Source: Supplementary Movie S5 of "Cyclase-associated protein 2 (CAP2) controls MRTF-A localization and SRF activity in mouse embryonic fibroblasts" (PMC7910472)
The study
The authors compare immortalised mouse embryonic fibroblasts (MEFs) from CAP2 knockout embryos and control littermates. They examine actin, the distribution of MRTF-A within the cell, and the activity of the transcription factor SRF. MRTF-A is an SRF coactivator that can shuttle between cytosol and nucleus and binds monomeric actin.

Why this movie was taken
It shows CAP2 knockout MEFs given serum; Movie S4 is the control counterpart. Cells stably carry GFP-tagged MRTF-A (green), switched on with doxycycline 24 h before imaging. They were serum-starved for 48 h, then 20% fetal calf serum was added under the microscope; the label '+ serum' marks when serum was added. Single panel, one green channel, confocal microscope with 63x objective, 37 °C. The printed clock runs from 0 to 1245 s over 84 frames, which would be about 15 s per frame if evenly spaced. No scale bar is seen in the frames supplied.

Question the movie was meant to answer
Where is MRTF-A-GFP in knockout cells before and after serum is added, and does its distribution change, and if so when?

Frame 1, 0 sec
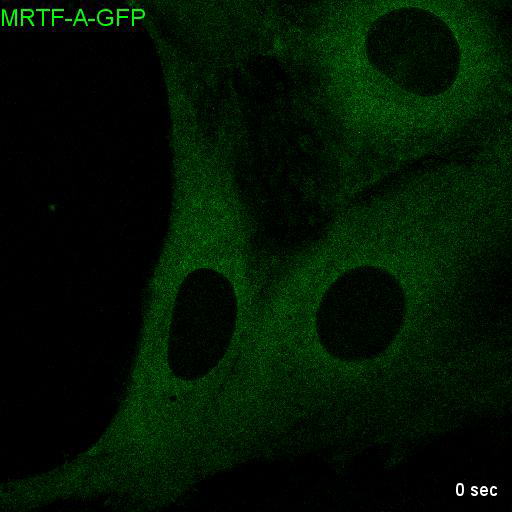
These fibroblasts are holding MRTF-A in the cytosol: MRTF-A-GFP fills the cytoplasm diffusely, while all three nuclei in view are sharply outlined voids, the upper one perhaps very slightly less empty. No serum label is shown yet, so this is the starved baseline.

In fibroblasts generally, monomeric actin binds the RPEL motifs of MRTF-A, which hides its nuclear import signal and favours its export. Serum lipids activate Rho, actin polymerises, the monomer pool falls, and freed MRTF-A enters the nucleus to switch on SRF target genes, many of them cytoskeletal. MRTF-A location thus serves as an indirect readout of available actin monomer. CAP proteins bind monomers and help recycle filaments, so losing CAP2 could shift that readout at rest, alter the serum response, or both.

The empty nuclei argue that, in these cells, losing CAP2 has not abolished the ability to keep MRTF-A out of the nucleus; enough actin monomer is probably still available to do so. A still image cannot separate blocked import from import balanced by rapid export. The dim region between the nuclei may be a weakly expressing neighbour or a thin or organelle-rich area. Serum will now test whether MRTF-A can be released, and how quickly.

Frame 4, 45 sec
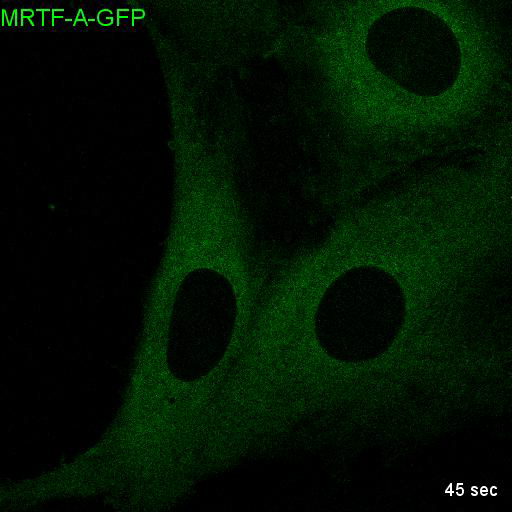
The starved cells keep MRTF-A in the cytosol: all three nuclei stay sharply outlined and nearly empty of MRTF-A-GFP through 45 s, with no serum label yet. Exclusion is therefore a stable baseline in these knockout cells on this timescale, with no sign of spontaneous accumulation in the nucleus. Probably enough monomeric actin remains bound to MRTF-A to keep import low, export high, or both; a steady distribution still cannot tell these apart.

The cytoplasm around the nuclei holds its signal, while the region between the nuclei and some outer margins dim modestly. Because the nuclei gain nothing, this is not MRTF-A moving inward. A slight upward shift of the focal plane, leaving the thinnest cytoplasm below it, is the likelier cause, and slow changes in cell thickness are possible. That mildly favours the earlier suggestion that the dim region is thin, though a weakly expressing neighbour is not excluded.

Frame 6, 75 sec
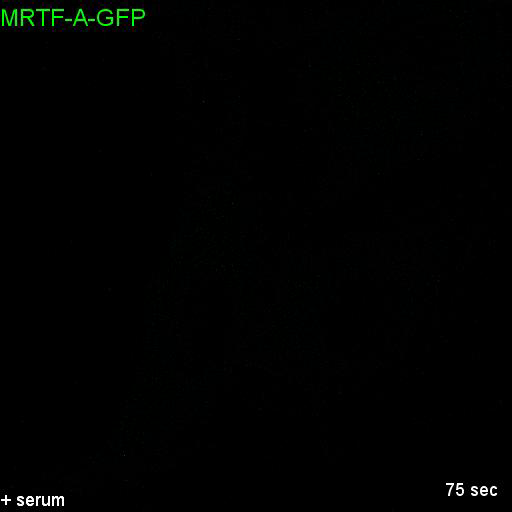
Serum has now reached the knockout cells, as its label is present by 60 s, within 15 s of the last baseline image, but MRTF-A's response cannot be read yet. At 60 s MRTF-A-GFP vanishes from every cell at once, including the cytoplasm that was steady until now, and by 75 s only a trace has come back. Import would move signal into the nuclei rather than erase it, and degradation could not clear the protein from all cells within 15 s and then reverse. The control cells of the companion movie also go dark for one frame around serum addition and return at the next, so this is not a consequence of losing CAP2. Most likely adding medium knocked the cells out of the focal plane; another interruption of recording is not excluded.

The trace at 75 s lies where cytoplasm was, with gaps at the former nuclear positions. That gives no hint of early nuclear entry, but it is too weak for a reliable nuclear-to-cytoplasmic ratio.

In other fibroblasts, serum activates Rho and actin assembly quickly, and MRTF-A typically accumulates in nuclei over minutes. Signalling may therefore have begun here unseen, and the first refocused frame will be the earliest usable test.

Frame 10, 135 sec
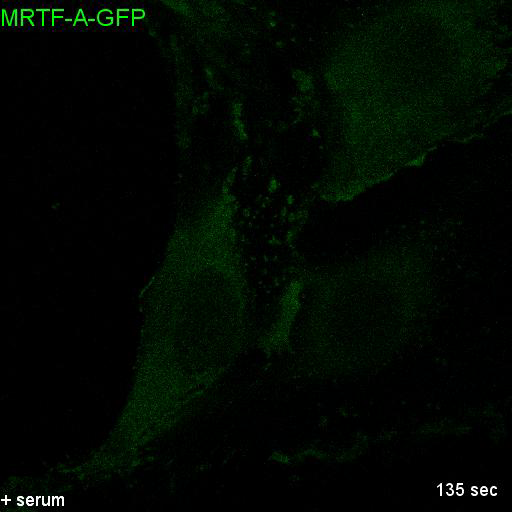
MRTF-A is still mainly cytosolic about 75–90 s after serum, but the nuclei are no longer clearly empty. As MRTF-A-GFP returns, all three nuclei reappear at 90–105 s as dark voids; by 135 s they hold visible signal and their outlines stay blurred, most in the right-hand cell, though each remains dimmer than its cytoplasm.

This could be the first import of MRTF-A freed from actin monomers, as serum-driven assembly depletes that pool. However, thin margins, strips and puncta that probably lie on the substrate sharpen from 105 s while the nuclear outlines are still soft. That order fits a focal plane climbing back from beneath the cells through their lower surface, where cytoplasm under a nucleus would also fill the void; a plane descending from above should sharpen the nuclei first. Early entry is therefore possible, not established.

The return of the same cells supports defocus over protein loss. The formerly dim region now shows puncta and strips, probably thin, vesicle- or vacuole-rich cytoplasm. The bright lower margin of the upper cell could be a ruffle or simply a newly focused edge.

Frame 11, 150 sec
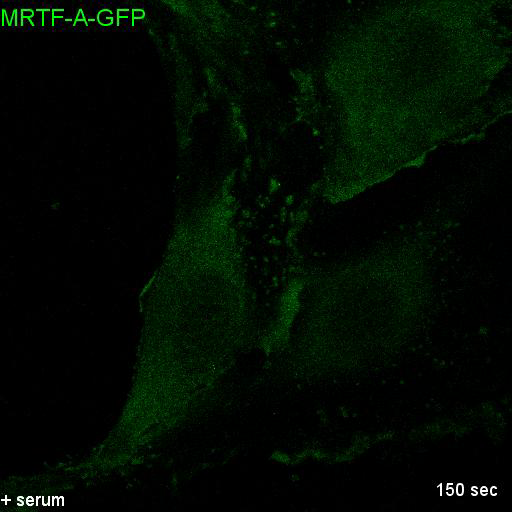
MRTF-A remains mainly cytosolic in the knockout cells, but its exclusion from the nuclei looks weaker still. At 150 s, the left and upper nuclei remain as shallow, blurred dips in MRTF-A-GFP, and the right-hand nucleus is hard to tell from its cytoplasm. No nucleus exceeds its cytoplasm, so this is at most partial equalisation, as expected if some MRTF-A has been released from actin monomers and import is beginning to outpace export.

Focus drift still competes with that reading, because thin structures sharpen over the same 15 s: the upper cell's margin becomes a more continuous bright rim, and the strip below the right-hand cell is more complete. The upper margin has barely moved, so the rim shows no measurable protrusion. That mildly favours a newly focused edge over an advancing ruffle, although a ruffle folding in place is possible. True import should eventually bring nuclei level with or above their cytoplasm while the margins stay in steady focus.

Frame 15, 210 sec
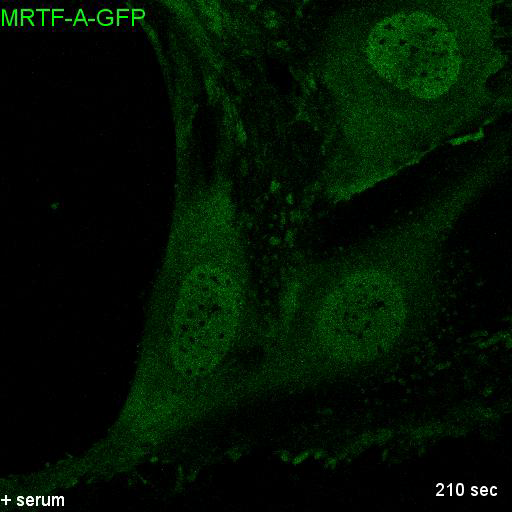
Serum has driven MRTF-A into the nuclei of these knockout cells: by 210 s, about 2.5 min after serum, all three nuclei hold roughly 1.6–1.8 times the signal of their adjacent cytoplasm. The three cross over almost together, level with cytoplasm at about 165–180 s and clearly above it by 195 s. The upper nucleus is then the brightest and the right-hand one the dimmest, but the right-hand cell's cytoplasm is also dim in this plane, so its relative enrichment is no weaker.

This is true entry, because MRTF-A-GFP now fills the nucleoplasm around sharp dark spots, first discernible at 165–180 s and probably nucleoli or the dense heterochromatin clusters typical of mouse nuclei. Cytoplasm beneath a nucleus would show no such pattern. That makes the earlier softening more likely to include some import, although the plane is still moving, since the strip between the lower cells fades as the nuclei sharpen, so the exact rate is uncertain.

Losing CAP2 therefore does not prevent release of MRTF-A. Probably actin assembly has depleted the monomers holding it, so import outruns export. Substantial MRTF-A remains cytosolic, and location alone does not report SRF activity.

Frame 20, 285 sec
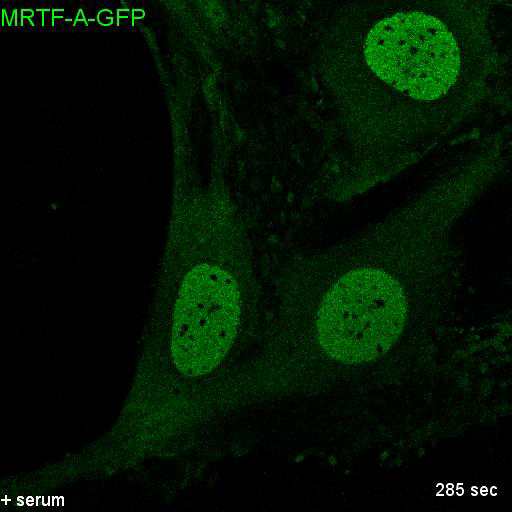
MRTF-A is now accumulating strongly in the nuclei of the knockout cells, so import clearly outpaces export. From 210 to 285 s, MRTF-A-GFP rises steadily by about 70–80% in all three nuclei until they stand out sharply, at roughly three to four times their adjacent cytoplasm. By 285 s, about 3.5–4 min after serum, the starved pattern is fully inverted. The upper nucleus is brightest and most enriched. The right-hand nucleus is the dimmest, but relative to its own cytoplasm it is not behind the left one. No plateau is visible yet.

The rise in the nuclei as the cytoplasm dims indicates transfer of existing protein, since new synthesis could hardly fill nuclei this fast. Fading puncta and margins suggest the focus is rising slightly, which may add to the cytoplasmic loss. Refocusing cannot explain the gain, however, because nuclei in sharp focus were empty before serum.

Actin monomers are probably depleted in both compartments. In other fibroblasts, serum also triggers formin-driven actin assembly inside nuclei, which limits MRTF-A export; that could contribute here, but actin is not labelled.

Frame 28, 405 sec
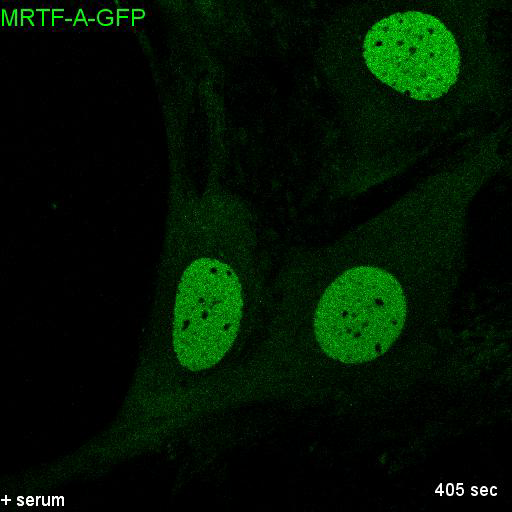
MRTF-A keeps moving from cytosol to nucleus in the knockout cells, at a falling rate. From 285 to 405 s, about 6 min after serum, MRTF-A-GFP rises by about a third in all three nuclei while the cytoplasm dims further. The upper nucleus gains the most and still leads; the left and right-hand nuclei gain about equally, so the right-hand one keeps its small deficit. Very few of even the upper nucleus's pixels approach the display limit, so its lead is real.

The cells thus differ mainly in amount and modestly in pace, not in whether they respond. As the cytosolic pool shrinks, import should slow and approach balance with any remaining export. Fading puncta and changes in the smaller intranuclear gaps suggest that focus is still rising, so cytoplasmic loss is probably overstated. The larger gaps persist as the surrounding nucleoplasm brightens, so MRTF-A remains largely excluded there. The nuclei show no reversal, consistent with continued depletion of available actin monomer.

The left nucleus also glides about a twentieth of its length toward that cell's upper process, carrying its gaps, while the other two stay nearly in place. Cytoskeletal forces are probably repositioning it, though neither actin nor myosin is labelled.

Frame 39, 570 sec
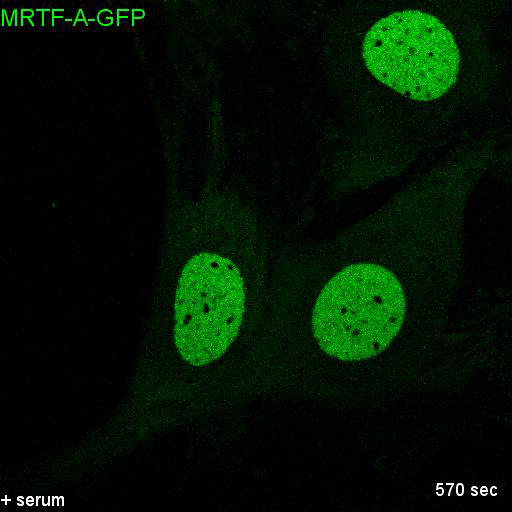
MRTF-A is approaching a nuclear-dominated distribution in the knockout cells, with transfer continuing but slowing. From 405 to 570 s, about 8.5 min after serum, MRTF-A-GFP rises by only 8% in the upper nucleus, 12% in the left and 16% in the right-hand one, so the left and right-hand nuclei become equally bright and the upper levels off first. The cytoplasm fades a little more in all three cells.

Slowing is expected as the cytosolic pool available for import runs down. Small nuclear gains can accompany a visible cytoplasmic loss, although fading of thin processes means focus may still exaggerate it. Bleaching alone would dim nuclei too, and they do not dim. The larger nuclear gaps keep their pattern in the lower cells, so the optical section through those nuclei is fairly stable and their gain is probably real.

Nothing returns to the cytosol, so the available actin monomer pool has probably not recovered enough to restore net export. Continued shuttling at near balance would look the same as retention on chromatin, perhaps with SRF.

The left nucleus meanwhile glides another twentieth of its length toward its upper process, gaps intact, while the upper nucleus stays put and the right-hand one barely moves.

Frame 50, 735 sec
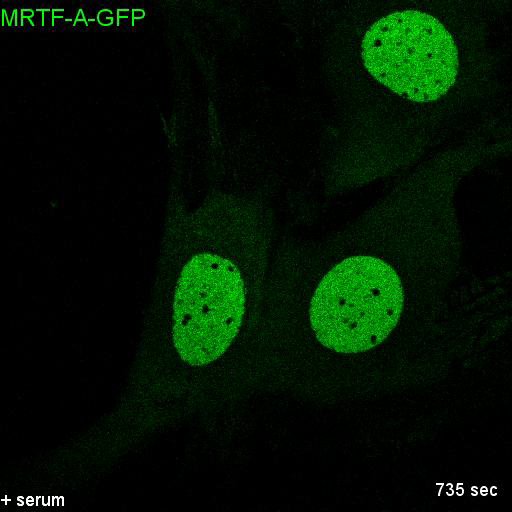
MRTF-A is near a plateau in the nuclei of these knockout cells, but the cells no longer follow the same course. From 570 to 735 s, about 11 min after serum, the right-hand nucleus still gains about 5%, the left is level, and the upper has passed its maximum and loses about 4%, while MRTF-A-GFP in the upper cell's cytoplasm toward its lower margin begins to brighten. Import and export are therefore close to balance, with slight net import in one cell and possibly slight net export in another. Bleaching shared by the field cannot explain opposite trends, and display saturation is negligible. A small change in focus or thickness of the upper cell remains possible, so recovery of actin monomer there is only a guess.

Cell shape also changes. The right-hand nucleus glides gradually toward the upper cell by under a tenth of its diameter, carrying its gaps in the same pattern, while the other two barely move, so this is not stage drift. That cell's concave outer margin draws inward, and the left cell's upper process appears to narrow. Serum-activated Rho and myosin contractility could explain this, though ordinary migration could too and neither actin nor myosin is labelled.

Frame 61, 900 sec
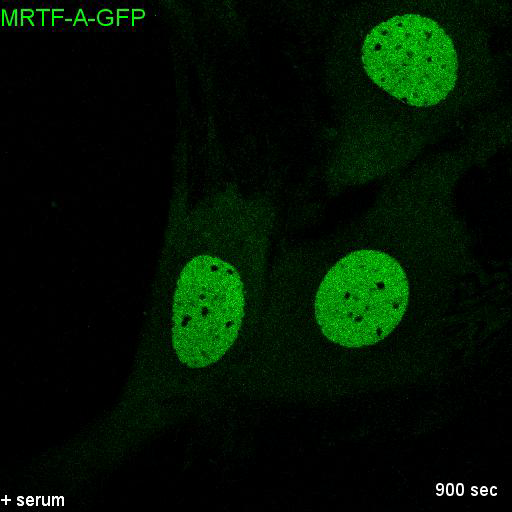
MRTF-A remains mostly nuclear in these knockout cells, but the upper and left nuclei are now slowly losing it. From 735 to 900 s, about 14 min after serum, MRTF-A-GFP falls by about 8% in the upper nucleus and 4% in the left, while it rises modestly in the upper cell's cytoplasm and slightly in the left cell's. The right-hand nucleus holds steady, so bleaching or a drop in illumination is unlikely. The opposite changes fit a small net export, as expected if actin monomer is starting to recover in those two cells. The nuclear outlines do not shrink, so the section is not simply slipping off the nuclei, but local changes in focus or cell thickness could contribute. The right-hand cell, by contrast, is still at a true plateau, with shuttling in balance or MRTF-A held by partners such as SRF.

The cells keep remodelling. The right-hand nucleus continues toward the upper cell, and the upper nucleus now shifts slightly the opposite way, toward it. Each carries its main gaps in place, so both move as rigid bodies, probably pulled or pushed by the surrounding cytoskeleton. The left cell's outer margin along its upper process draws slightly inward while the fine streaks there fade. This fits retraction under serum-driven contractility, although drifting focus could account for the fading.

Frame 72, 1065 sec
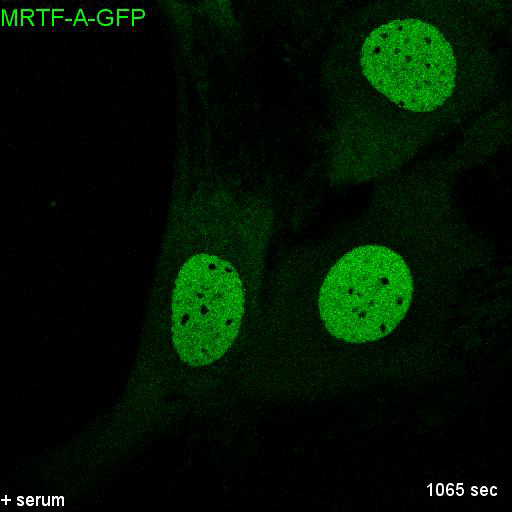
MRTF-A is still concentrated in the nuclei of the knockout cells about 17 min after serum, but the slow loss from two of them continues. From 900 to 1065 s, MRTF-A-GFP falls by a further 11% in the upper nucleus and 7% in the left, while their cytoplasm brightens by about a tenth. The right-hand nucleus does not change, so loss shared across the field, such as bleaching, is excluded. Net export in two of three cells is therefore the likelier reading, probably because actin monomer is partly recovering there while import and export stay balanced in the third. Actin is not labelled, so that cause is a guess. The smaller gaps of the upper nucleus change somewhat, so a shift of its optical section may add to its apparent loss.

The upper and right-hand nuclei continue to approach each other, each by roughly a twentieth of its diameter, while the left one barely moves. Their larger gaps still travel with them, fitting whole-nucleus transport by cytoskeletal forces. The far end of the left cell's upper process gradually brightens. Some of that could be MRTF-A leaving the nucleus, but the gain is patchy, so local thickening or a focus change probably contributes. This weakens the earlier suggestion that fading streaks there marked simple retraction.

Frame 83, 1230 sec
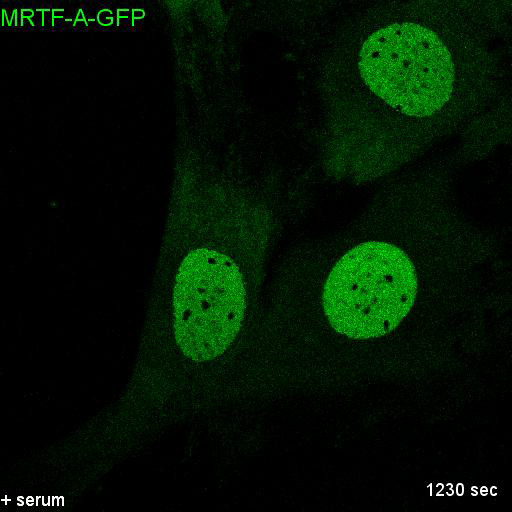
MRTF-A stays predominantly nuclear in the knockout cells about 19–20 min after serum, while its partial return to the cytosol goes on. From 1065 to 1230 s, the upper nucleus loses a further 10% and the left 7%, and MRTF-A-GFP in both cells' cytoplasm brightens again; the right-hand nucleus holds. From their maxima the upper nucleus is now down by nearly 30% and the left by nearly 20%, though both still hold about four times the signal of adjacent cytoplasm. Net export as actin monomer partly recovers would look like this. The jagged lower margin of the upper cell and the clearer streaks in the left cell's process show that focus or thickness is changing there too. A general shift toward the substrate is not supported, because the low-lying margin below the right-hand cell stays out of focus. In NIH3T3 fibroblasts MRTF-A stays nuclear for hours after serum [PMC4963197], so a complete early reversal would be unexpected.

The upper and right-hand nuclei keep approaching, and the left nucleus again shifts about a twentieth of its length toward its upper process, all with their larger gaps in place. Cytoskeletal forces are probably still repositioning them.

In these three cells, then, CAP2 is dispensable for resting exclusion and for prompt nuclear entry; whether its loss alters rate, extent or duration needs the control movie and more cells.

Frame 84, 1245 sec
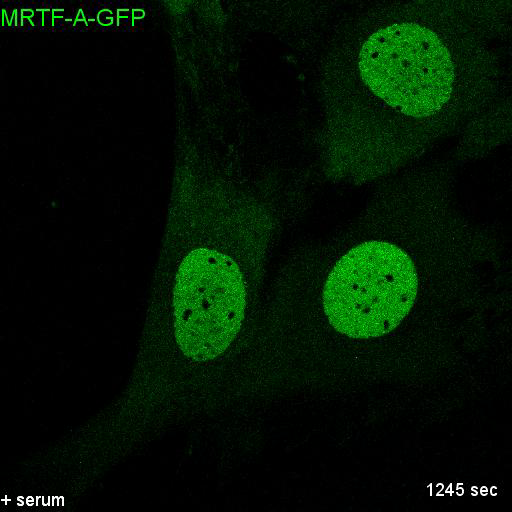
MRTF-A is still concentrated in the nuclei as the recording ends, about 20 min after serum. These last 15 s show no abrupt redistribution: MRTF-A-GFP, the gap patterns and the nuclear positions are almost unchanged. The upper and left nuclei are about 1% dimmer and their cytoplasm is level within noise, which is too little to judge alone but fits the slow decline already under way in those two cells rather than an end to it. The right-hand nucleus remains near its plateau. The slight smoothing of the upper cell's lower margin is probably a small focus change.

These knockout cells thus end with MRTF-A still largely released from cytosolic retention, probably because available actin monomer remains lower than at rest, with retention by nuclear partners as a possible contributor. In two of the three cells that release appears to be relaxing slowly. The movie does not show whether the response eventually reverses, or whether SRF target genes are being transcribed.

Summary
In fibroblasts, monomeric actin binds MRTF-A and keeps it cytosolic. Serum activates Rho, actin polymerises, and MRTF-A freed of monomer accumulates in the nucleus, where it coactivates SRF. The movie shows only MRTF-A, so the actin steps are inferred.

Starved CAP2 knockout cells excluded MRTF-A-GFP from all three nuclei (0–45 s). Serum arrived between 45 and 60 s, and signal vanished from all cells, most likely through defocus; the control movie also blanks for one frame at serum. The nuclei returned as dark voids at 90–105 s, then lost contrast at 135–150 s while focus climbed back through the cells. All three were about level with cytoplasm at 165–180 s and exceeded it by 195 s. MRTF-A accumulated strongly to 405 s and more slowly to 570 s, as expected when import and export approach balance. The cells then diverged. The right-hand nucleus reached a plateau by about 800 s and kept it. The upper nucleus declined from about 570–600 s and the left from about 700 s, ending some 30% and 20% below their maxima while their cytoplasm brightened. A partial net export is probable there; focus or thickness may contribute. All three cells remained mainly nuclear at 1245 s. Meanwhile the nuclei shifted position.

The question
MRTF-A-GFP is cytosolic before serum, with empty nuclei (0–45 s), and becomes predominantly nuclear afterwards. The movie answers location and direction of change clearly for three cells. Entry is unmistakable by 195 s, about 2–2.5 min after serum, when signal fills the nucleoplasm around dark gaps. The inversion is marked by 285 s and strong at 405 s, and nuclear dominance lasts to 1245 s, partly relaxed in two cells.

Onset is answered only partly: focus loss around 60–150 s hides the earliest import, and serum is timed only to within 15 s. In the control movie (S4), nuclei likewise start dark; in two dim control cells they draw level with cytoplasm about 1–1.5 min after serum, and in a bright one nearer 2 min, against roughly 2 min here. The small number of cells, uncertain serum times and shifting focus do not allow a claim that CAP2 loss changes baseline, speed or extent. SRF activity is not measured.

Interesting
First, the cells part late rather than early. All three cross over within about 15 s of each other, the right-hand nucleus reaching half its plateau only some 15–30 s after the others, yet later two nuclei lose MRTF-A while the right-hand one does not. That excludes simple bleaching. In two dim control cells nuclear dominance also weakens late, whereas bright control nuclei keep gaining, so this is not evidently an effect of losing CAP2. Recovery of actin monomer could set each cell's course. Longer z-stack recordings with a constant nuclear marker and an actin reporter would test this.

Second, MRTF-A avoids discrete intranuclear gaps, the larger of which persist from 210 s to the end. They are probably nucleoli or dense heterochromatin; exclusion is clear, identity is not. DNA and fibrillarin labelling would identify them, and FRAP would show whether nuclear MRTF-A is mobile or bound.

Third, the upper and right-hand nuclei approach each other from about 600 s, and the left nucleus glides toward its upper process between 285 and 570 s and again at the end. They carry their larger gaps with them while a background speck stays nearly put, so stage drift is unlikely. Movement is sure; serum-driven contractility is a guess, since ordinary migration could do this. Unstimulated controls and ROCK or myosin II inhibition, with labelled actin, would test it.

